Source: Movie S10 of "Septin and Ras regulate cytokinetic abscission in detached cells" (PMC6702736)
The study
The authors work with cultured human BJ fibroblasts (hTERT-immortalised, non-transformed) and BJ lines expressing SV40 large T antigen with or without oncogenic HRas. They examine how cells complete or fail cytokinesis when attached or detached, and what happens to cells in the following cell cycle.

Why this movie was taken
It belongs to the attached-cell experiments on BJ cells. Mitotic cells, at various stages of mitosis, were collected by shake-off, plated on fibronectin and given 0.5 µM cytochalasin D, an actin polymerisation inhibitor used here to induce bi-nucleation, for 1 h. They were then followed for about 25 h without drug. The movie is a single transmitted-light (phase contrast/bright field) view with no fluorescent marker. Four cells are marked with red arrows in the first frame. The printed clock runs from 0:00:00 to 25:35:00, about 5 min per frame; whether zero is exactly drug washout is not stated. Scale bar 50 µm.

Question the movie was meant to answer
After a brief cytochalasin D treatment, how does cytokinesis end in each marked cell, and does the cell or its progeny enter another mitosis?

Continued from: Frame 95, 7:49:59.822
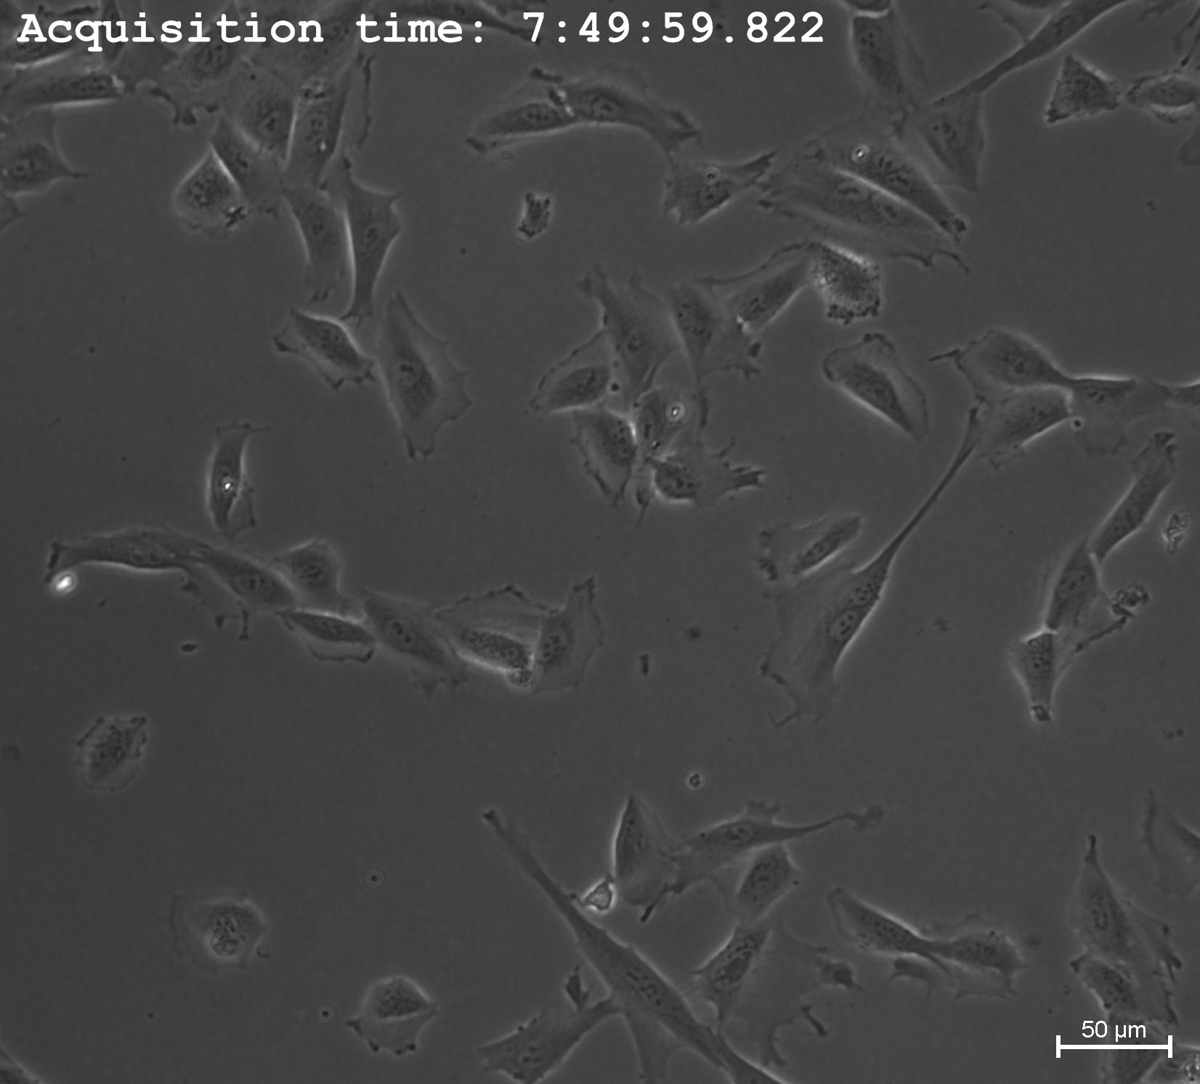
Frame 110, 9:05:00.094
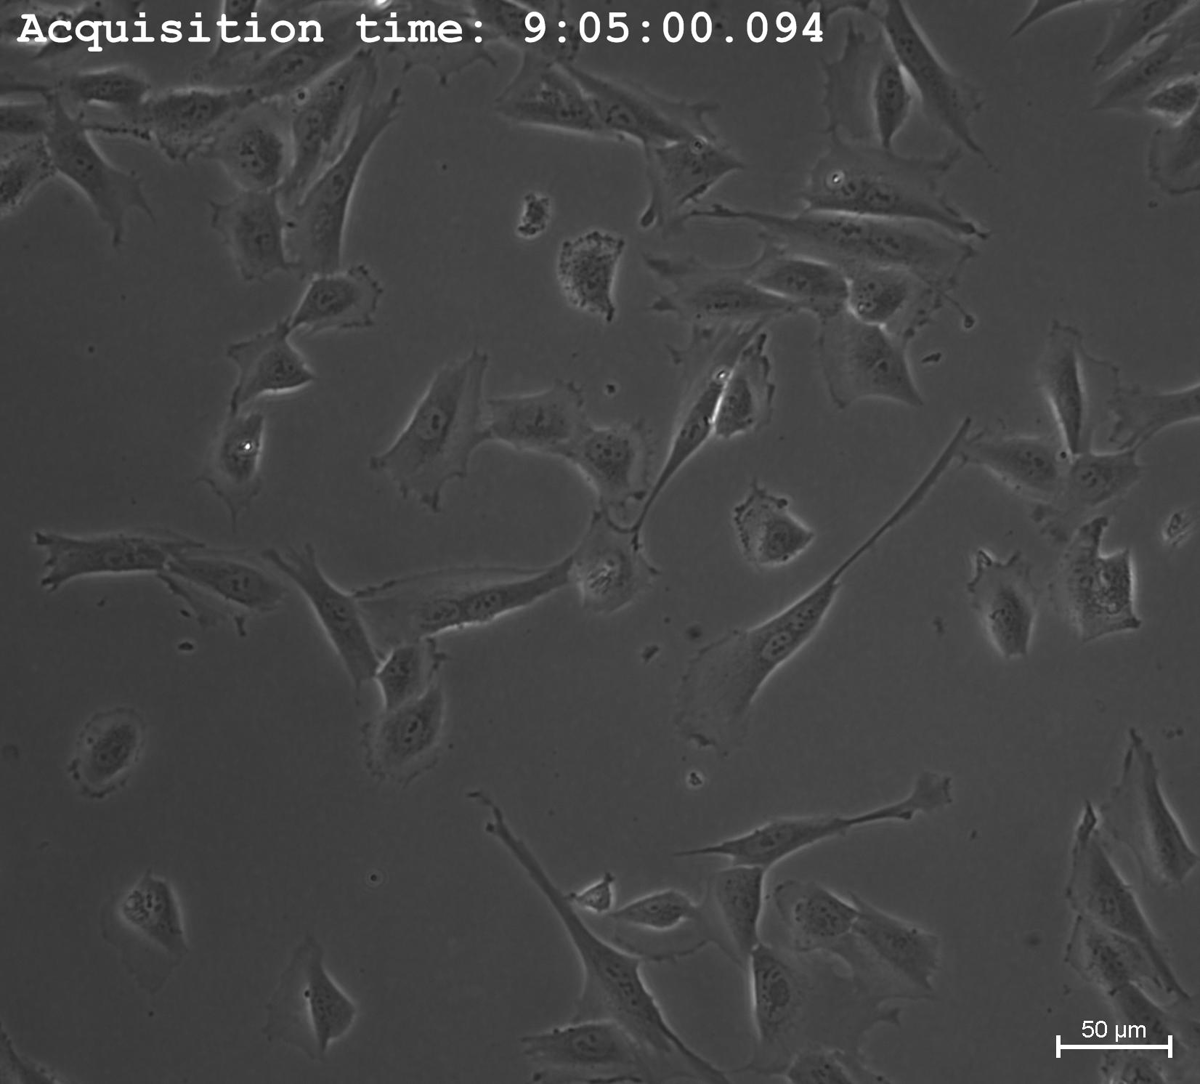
The fibroblasts are still in migratory interphase. None rounds up and furrows, so the question of re-entry into mitosis remains open for the marked cells. The right-hand binucleate cell now turns its polarity into net extension: its lower lamella advances roughly 30 µm while the far tip of its process stays anchored near the neighbours, so adhesion at the rear probably lags behind actin-driven protrusion at the front. The marked left cell, at the end of the left-hand chain, also elongates. It is stretched between the chain and a central neighbour by 8:35–9:05, and two nuclei seem to line up along its axis.

The central cluster breaks up. One cell leaves by 8:15, then contracts and becomes rough-edged, while another contracts to a serrated outline around 8:40 and respreads by 9:05. Such a reversible retraction fits myosin-driven contraction after adhesion release, not mitotic rounding. On the right, an elongated cell frees itself from the group by 8:40; late abscission or simple loss of adhesion could both explain this. The lower-right pair trades its narrow waist for broad contact, so a persisting bridge is still undecided.

The circular lower-left cell repolarises by 8:15, supporting temporary loss of polarity.

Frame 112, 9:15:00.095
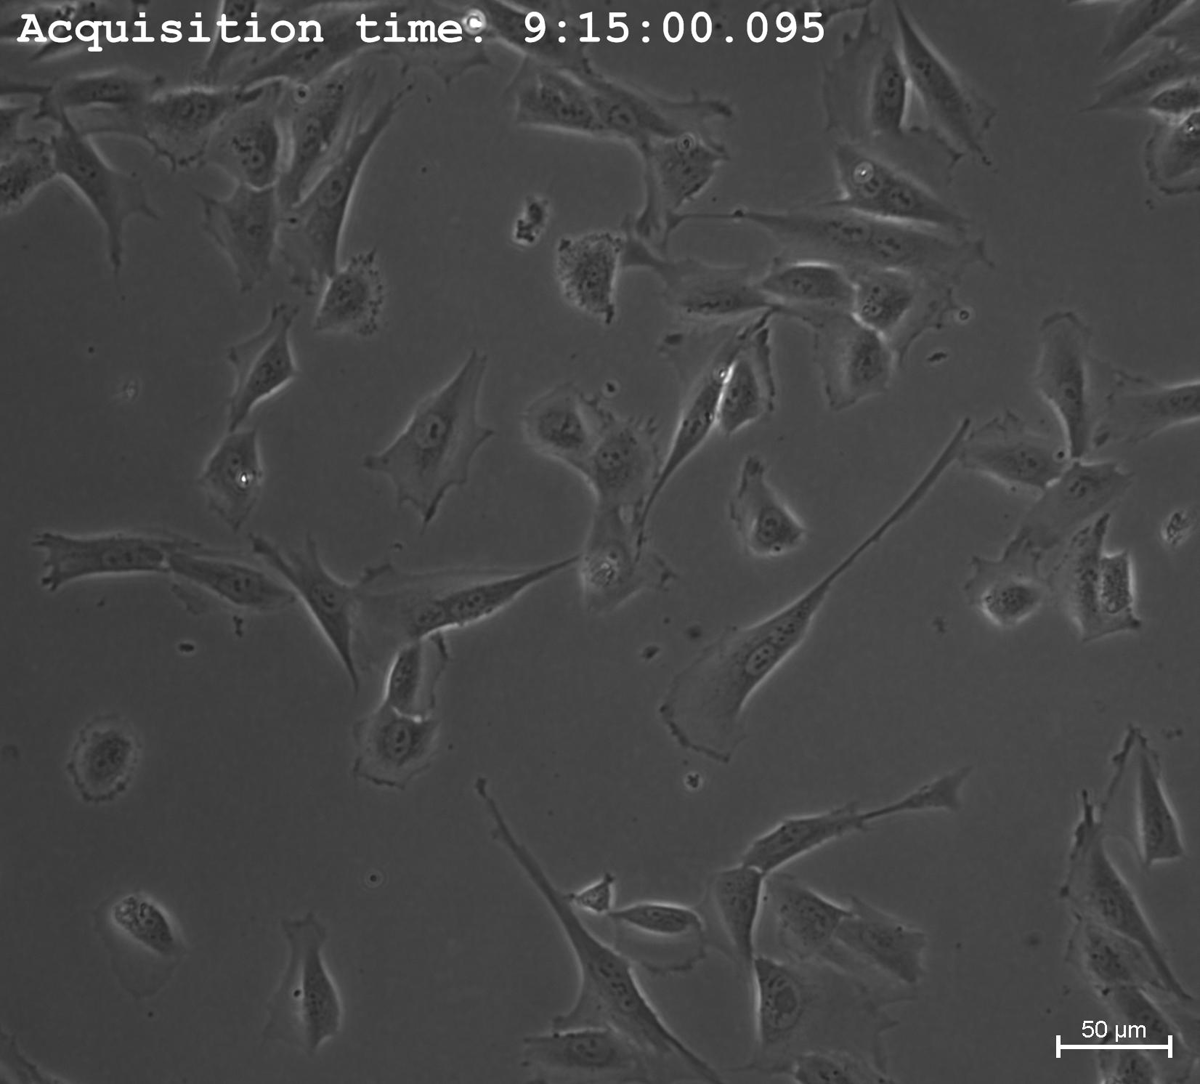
The fibroblasts remain in interphase and show how unevenly paced contact-breaking is: detachment takes minutes or less, probably because myosin tension recoils a margin once its adhesions give way. In the central cluster, one cell still reaches its left-hand neighbour at 9:10, but by 9:15 has let go and drawn up beside the cell on its other side. At upper left, a touching pair is apart by 9:10, and its upper member contracts to a serrated edge. Loss of adhesion explains both, though late abscission cannot be excluded.

Protrusion rebuilds other cells. The isolated serrated cell right of centre smooths its margin and extends upward, and one farther right spreads a thin lamella to its neighbour by 9:15, again fitting reversible retraction. The latter's bright lower rim is not mitotic rounding, because it is spreading at the same time.

The right-hand binucleate cell's lamella inches forward while its rear tip holds; it has not rounded for mitosis.

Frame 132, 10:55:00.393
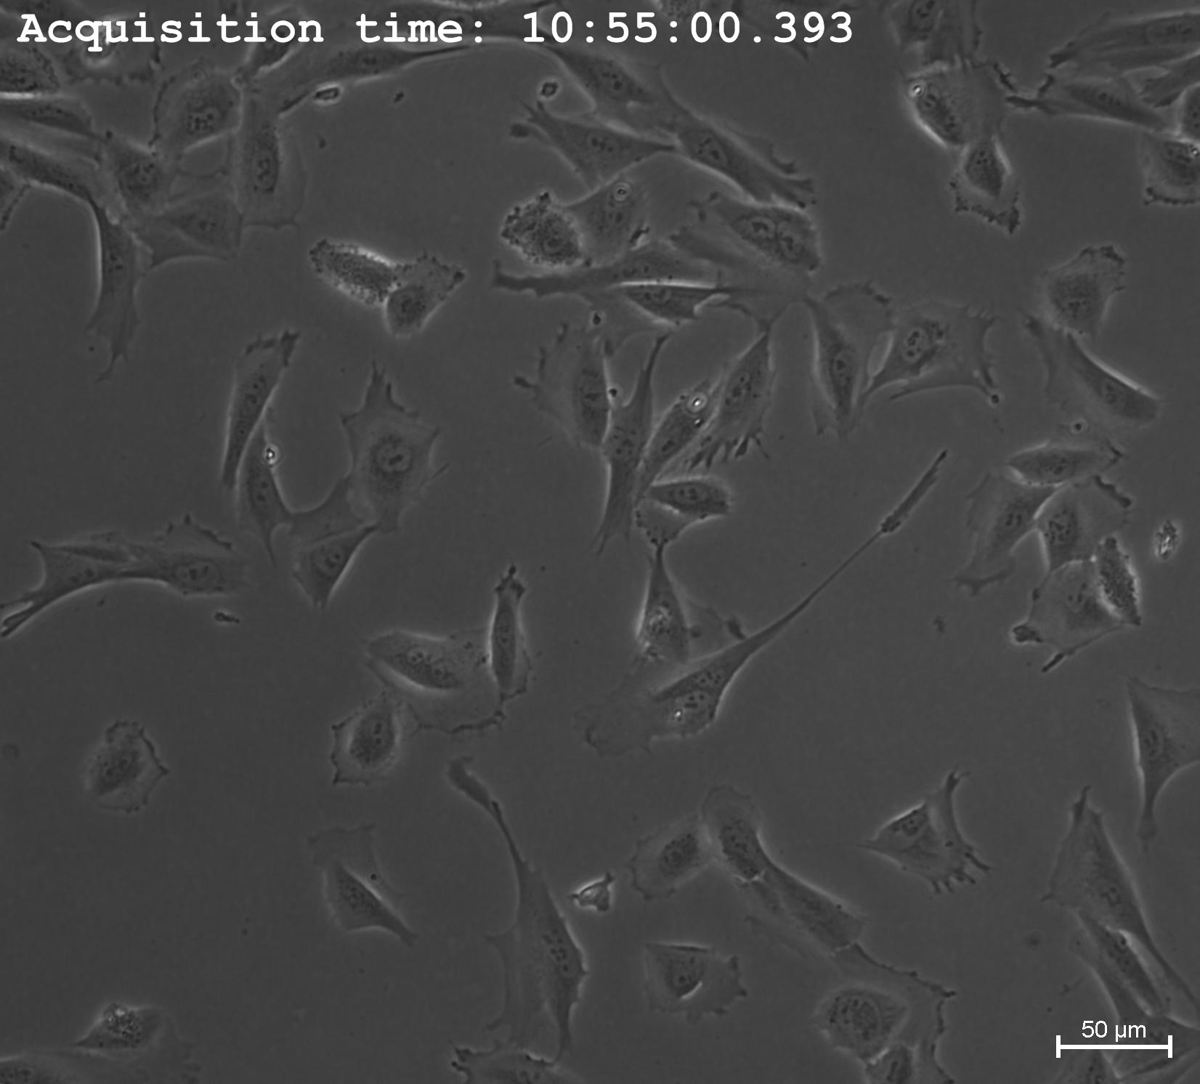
The right-hand binucleate cell has turned anchored stretching into real translocation: actin-driven protrusion leads, and the body and nuclei follow by roughly 30–40 µm while the long rear process lags. By 10:55 its neighbour has withdrawn from the process, yet the process tip barely recoils. That tip is therefore probably held by its own substrate adhesions, not merely by cell contact. A local thickening persists along the process. The front then broadens sideways, and two nuclei in one body do not prevent sustained migration. The cell shows no rounding or furrow.

Tension also breaks contacts abruptly in the other binucleate cell. The marked left cell, stretched toward the central cluster with two nuclei side by side at 9:25–9:35, releases its long process between 9:35 and 9:45, then becomes compact without dividing.

Fibroblasts at upper left and upper centre contract from elongated forms into rough-edged, phase-bright bodies by 10:40, while a rough one at right flattens after 9:50. Such contraction and respreading, without a clean sphere or furrow, fits a transient loss of adhesion better than mitosis.

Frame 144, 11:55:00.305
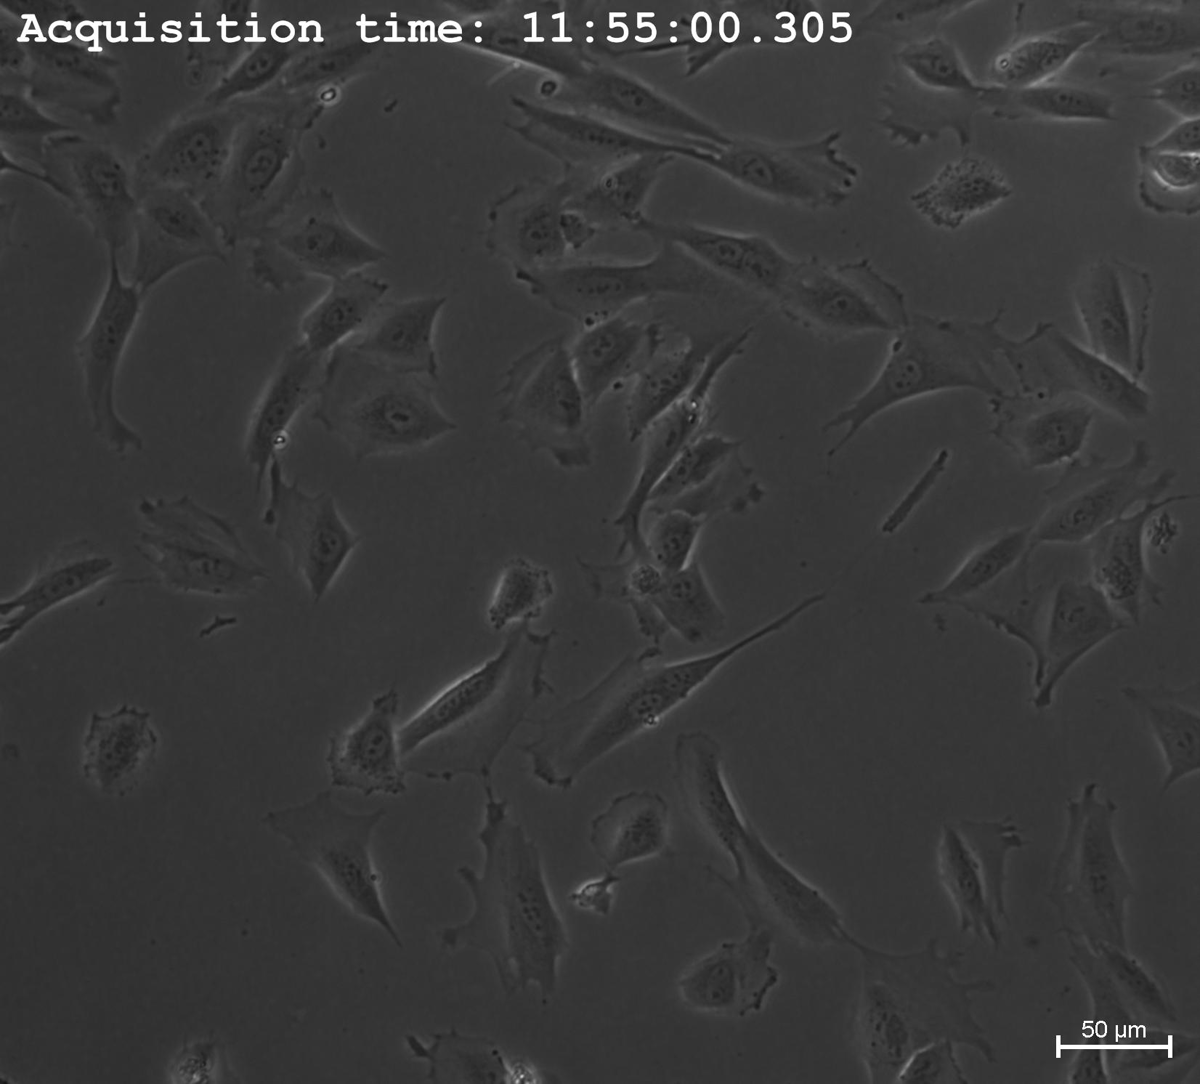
The binucleate cell on the right finally pays for its anchored rear. Myosin-driven contraction and forward migration stretch the process until it thins to a thread by 11:15–11:25, leaving a rod about 45 µm long where its tip and local thickening had been. The rod barely moves while the tail shortens toward the body and the front advances roughly 30 µm. This supports substrate adhesion at the tip: the cytoplasm probably gave way before those adhesions did. A faint strand still runs toward the rod at 11:55, so complete severing is likely but unproven. The cell does not round or furrow, although its nuclei are now hard to tell apart.

The rough pair at upper left smooths and respreads by 11:45, after one member extends and then releases a process, again fitting transient contraction. Below the central cluster, a slender cell shrinks to a compact, rough-edged body by 11:15 without dividing. At the upper-right edge, another cell becomes rounder and bright-rimmed by 11:45; it could be entering mitosis or simply retracting.

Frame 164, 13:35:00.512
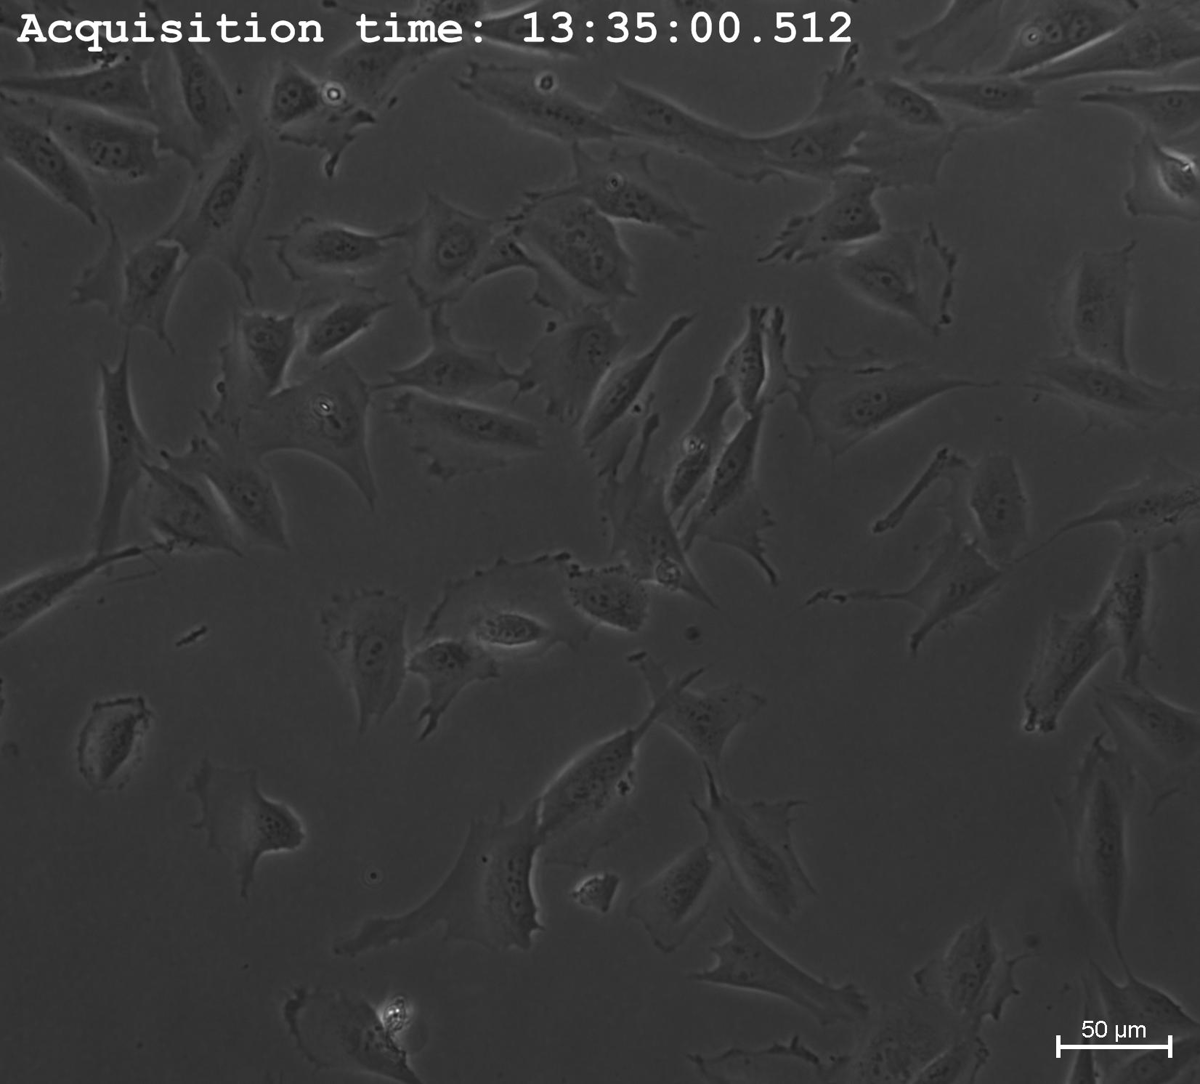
The right-hand binucleate cell finally releases its rear. Its tail lengthens as the front and body advance about 40 µm, and its tip holds at nearly the same spot through 13:20, when a neighbour's process reaches it. By 13:35 the tail has shortened by roughly 60 µm, while the neighbour's process remains behind, extended. Probably the tip's adhesions failed and myosin tension drew the tail in, completing a slow-stretch, fast-release cycle. Two nuclei are visible in its single body at 13:05–13:15, and it still shows no rounding or furrow.

The rod it left stays attached, and by 13:35 its upper end appears branched and broader. It may retain local actin activity, although contact with the adjacent cell could look similar.

The marked left cell, now left of the central cluster, spreads from a slender form into a broad disc by 12:25, then extends a ruffled lamella toward the cluster, so the second binucleate cell also resets its polarity without dividing. In the lower centre, two overlapping elongated cells draw apart to a narrow junction. The rounded cell at the upper-right edge spreads without a visible furrow, favouring retraction over mitosis.

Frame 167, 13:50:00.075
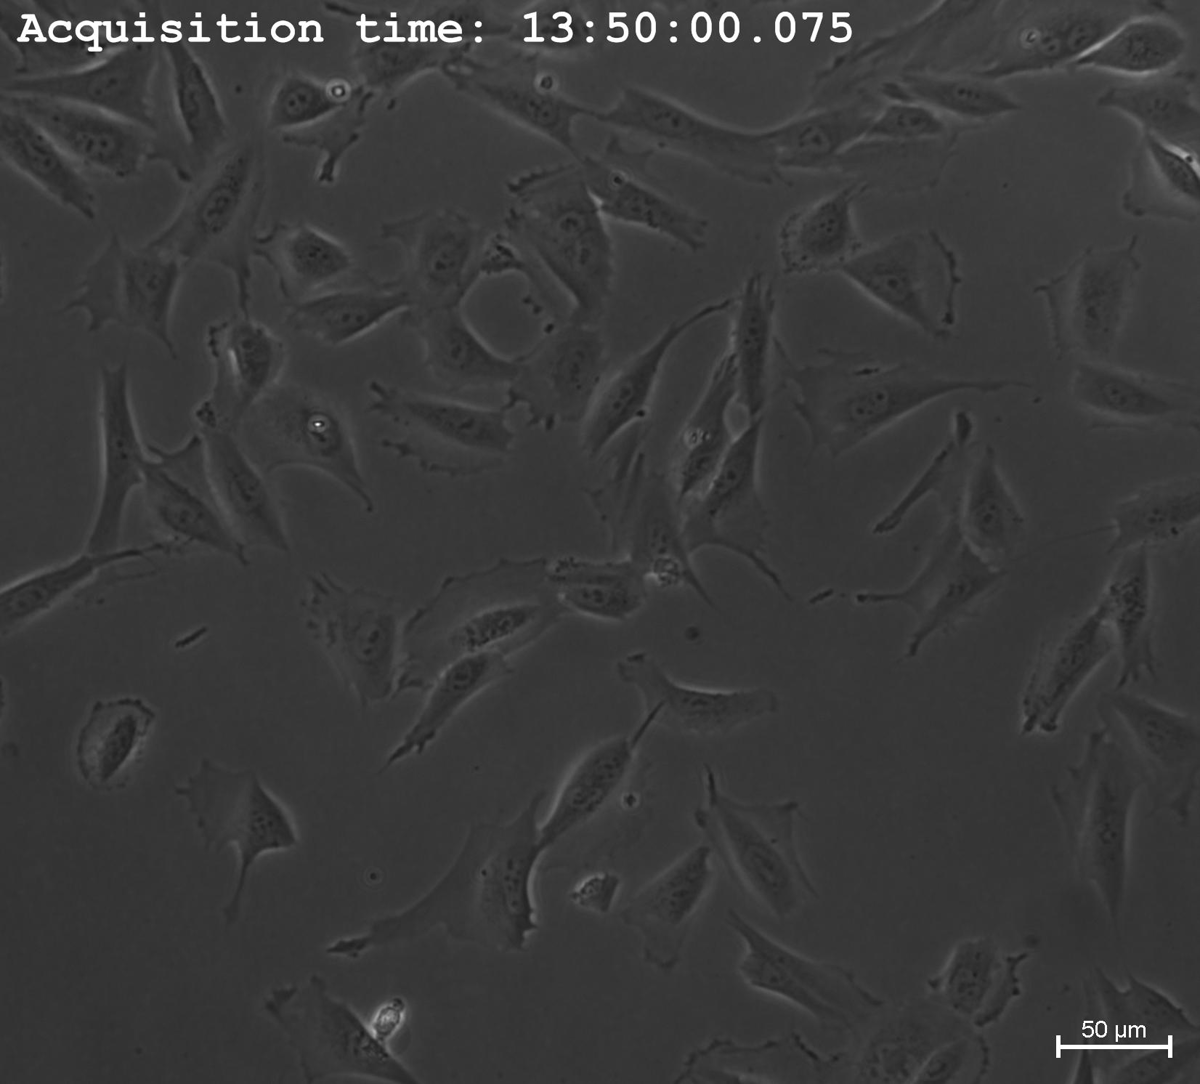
The fibroblasts remain in migratory interphase, mainly replacing old attachments with new ones. In the central cluster, one cell lets go of its left-hand neighbour by 13:40, gathers against the cell above, then faces the open gap with a smooth concave edge by 13:45. That edge probably marks contractile actin pulling between two anchored ends. Below, a compact cell elongates away from the ruffled disc, and another loses its downward contact by 13:45 and stretches sideways.

On the right, a cell draws in a long process by 13:45, leaving a faint strand, probably a retraction fibre. A nearby trailing process appears to leave a small piece of its tip behind. The older rod's branched upper end consolidates into a knob shifted upward, either through residual actin activity or traction from the adjacent cell.

No cell furrows. At the upper-right edge, one cell becomes compact and bright-rimmed, though it keeps a taper; early mitotic rounding or retraction are both possible, and illumination flicker limits the comparison.

